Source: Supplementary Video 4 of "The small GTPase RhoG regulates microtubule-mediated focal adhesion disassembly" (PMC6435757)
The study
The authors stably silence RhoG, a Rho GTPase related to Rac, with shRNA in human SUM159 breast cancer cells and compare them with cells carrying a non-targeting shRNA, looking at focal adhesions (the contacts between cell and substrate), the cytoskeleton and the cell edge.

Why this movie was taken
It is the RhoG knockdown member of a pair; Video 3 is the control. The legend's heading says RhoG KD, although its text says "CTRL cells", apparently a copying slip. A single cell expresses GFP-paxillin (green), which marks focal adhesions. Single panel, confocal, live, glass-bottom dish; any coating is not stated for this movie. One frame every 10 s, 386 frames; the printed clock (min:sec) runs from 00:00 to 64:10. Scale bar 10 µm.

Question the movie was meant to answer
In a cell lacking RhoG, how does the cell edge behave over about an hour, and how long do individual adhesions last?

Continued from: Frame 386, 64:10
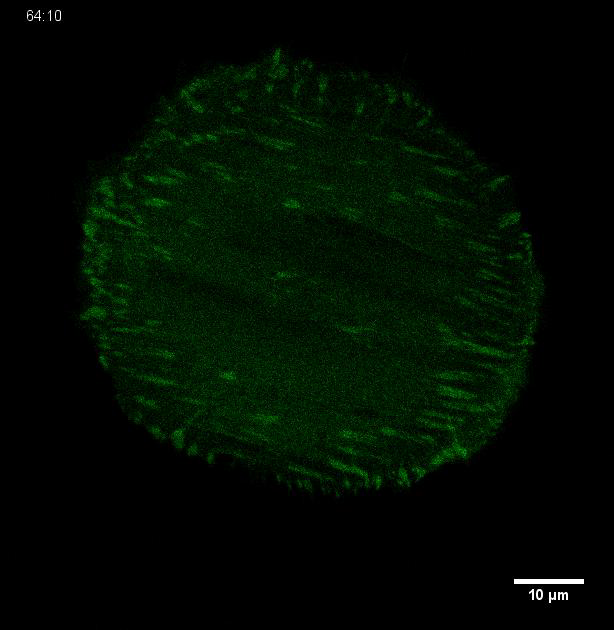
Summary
This cell runs two adhesion systems: a persistent set of aligned adhesions, probably anchoring contractile stress fibres, and a margin where small protrusions make and lose contacts. At 00:00 GFP-paxillin already marks long adhesions on both flanks and deeper inside. Most of the larger ones can be followed for nearly the whole hour, and the central one reaches 64:10. They slide slowly: left-side adhesions creep inward while right-side ones creep the opposite way.

Meanwhile the cell dismantled its lower-left marginal band (08:20-10:50), after which that edge drew in by about 1.5 µm until 23:50. It anchored an upper-left tip (13:20), filled out near the top (by 32:00) and withdrew then re-extended its right flank (29:00-38:20) while a neighbouring tip recedes by nearly 3 µm. It built and thinned a lower-left paxillin zone (about 38:40-49:30), and spread its right and lower right behind a lasting paxillin rim (49:30-64:10). Single steps were usually 1-3 µm, but gains accumulated: the upper-left margin ended up to 6 µm farther out, the bottom and lower left lost 1-3 µm, and the cell's area grew by about 7%. It stayed round, without a sustained front.

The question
The movie answers the question for this cell. Its edge fluctuates locally, with scattered protrusions and retractions but no polarized advance; 00:00, 32:00 and 64:10 show this best. Adhesion lifetimes range widely. The diffuse lower-left zone comes and goes within about ten minutes, some tip contacts last over ten minutes (13:20-23:50), and one large interior adhesion fades slowly between about 20 and 38 minutes. Roughly four fifths of the larger adhesions present at the start could be followed to the end, so their lifetimes are minimum values, and linking in crowded regions may flatter this figure. In the paired control (Video 3), one elongated cell throws out and withdraws lobes of 10 µm or more. Its edge sweeps about five times more area in five minutes, and only about a quarter of its starting adhesions could be followed that long. The contrast fits longer-lived adhesions and a quieter edge after RhoG loss, but one cell of each kind, with different shapes and image noise, cannot establish it, and the legend itself is inconsistent about the genotype.

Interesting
First, the long-lived adhesions slide toward one another, mostly by 1.5-4 µm over the hour and steadily from the start, which stage drift cannot explain. This suggests slow treadmilling or slippage under stress-fibre contraction; elsewhere, inward sliding of adhesions followed a local rise in traction and myosin II (PMC11217342). I am fairly confident of the motion, not its cause. Adhesion tracking with an actin marker, traction microscopy and low-dose blebbistatin would test it.

Second, a group of small adhesions appears beneath the cell centre, far from any edge, from about 33:00, and one of them at least doubles in strength after 49:30. They may have assembled on existing stress fibres rather than under a lamellipodium. Confidence is moderate: the central adhesion beside them did not change as they appeared, which argues against refocusing, but the membrane there could have settled closer to the dish. TIRF imaging with actin and a second adhesion marker would help.

Third, paxillin runs along the lower-left corner's oblique arm in pulses, at about 02:40, 07:40 and 12:20, roughly five minutes apart. Each brightens near the base and shifts about 1 µm inward within a minute or two. The arm then stays faint until one more burst at about 43:40. Intermittent actin flow or loading of an actin bundle could do this. The repetition is clear, the mechanism speculative; a talin tension sensor imaged with actin, with focus held, could test it.

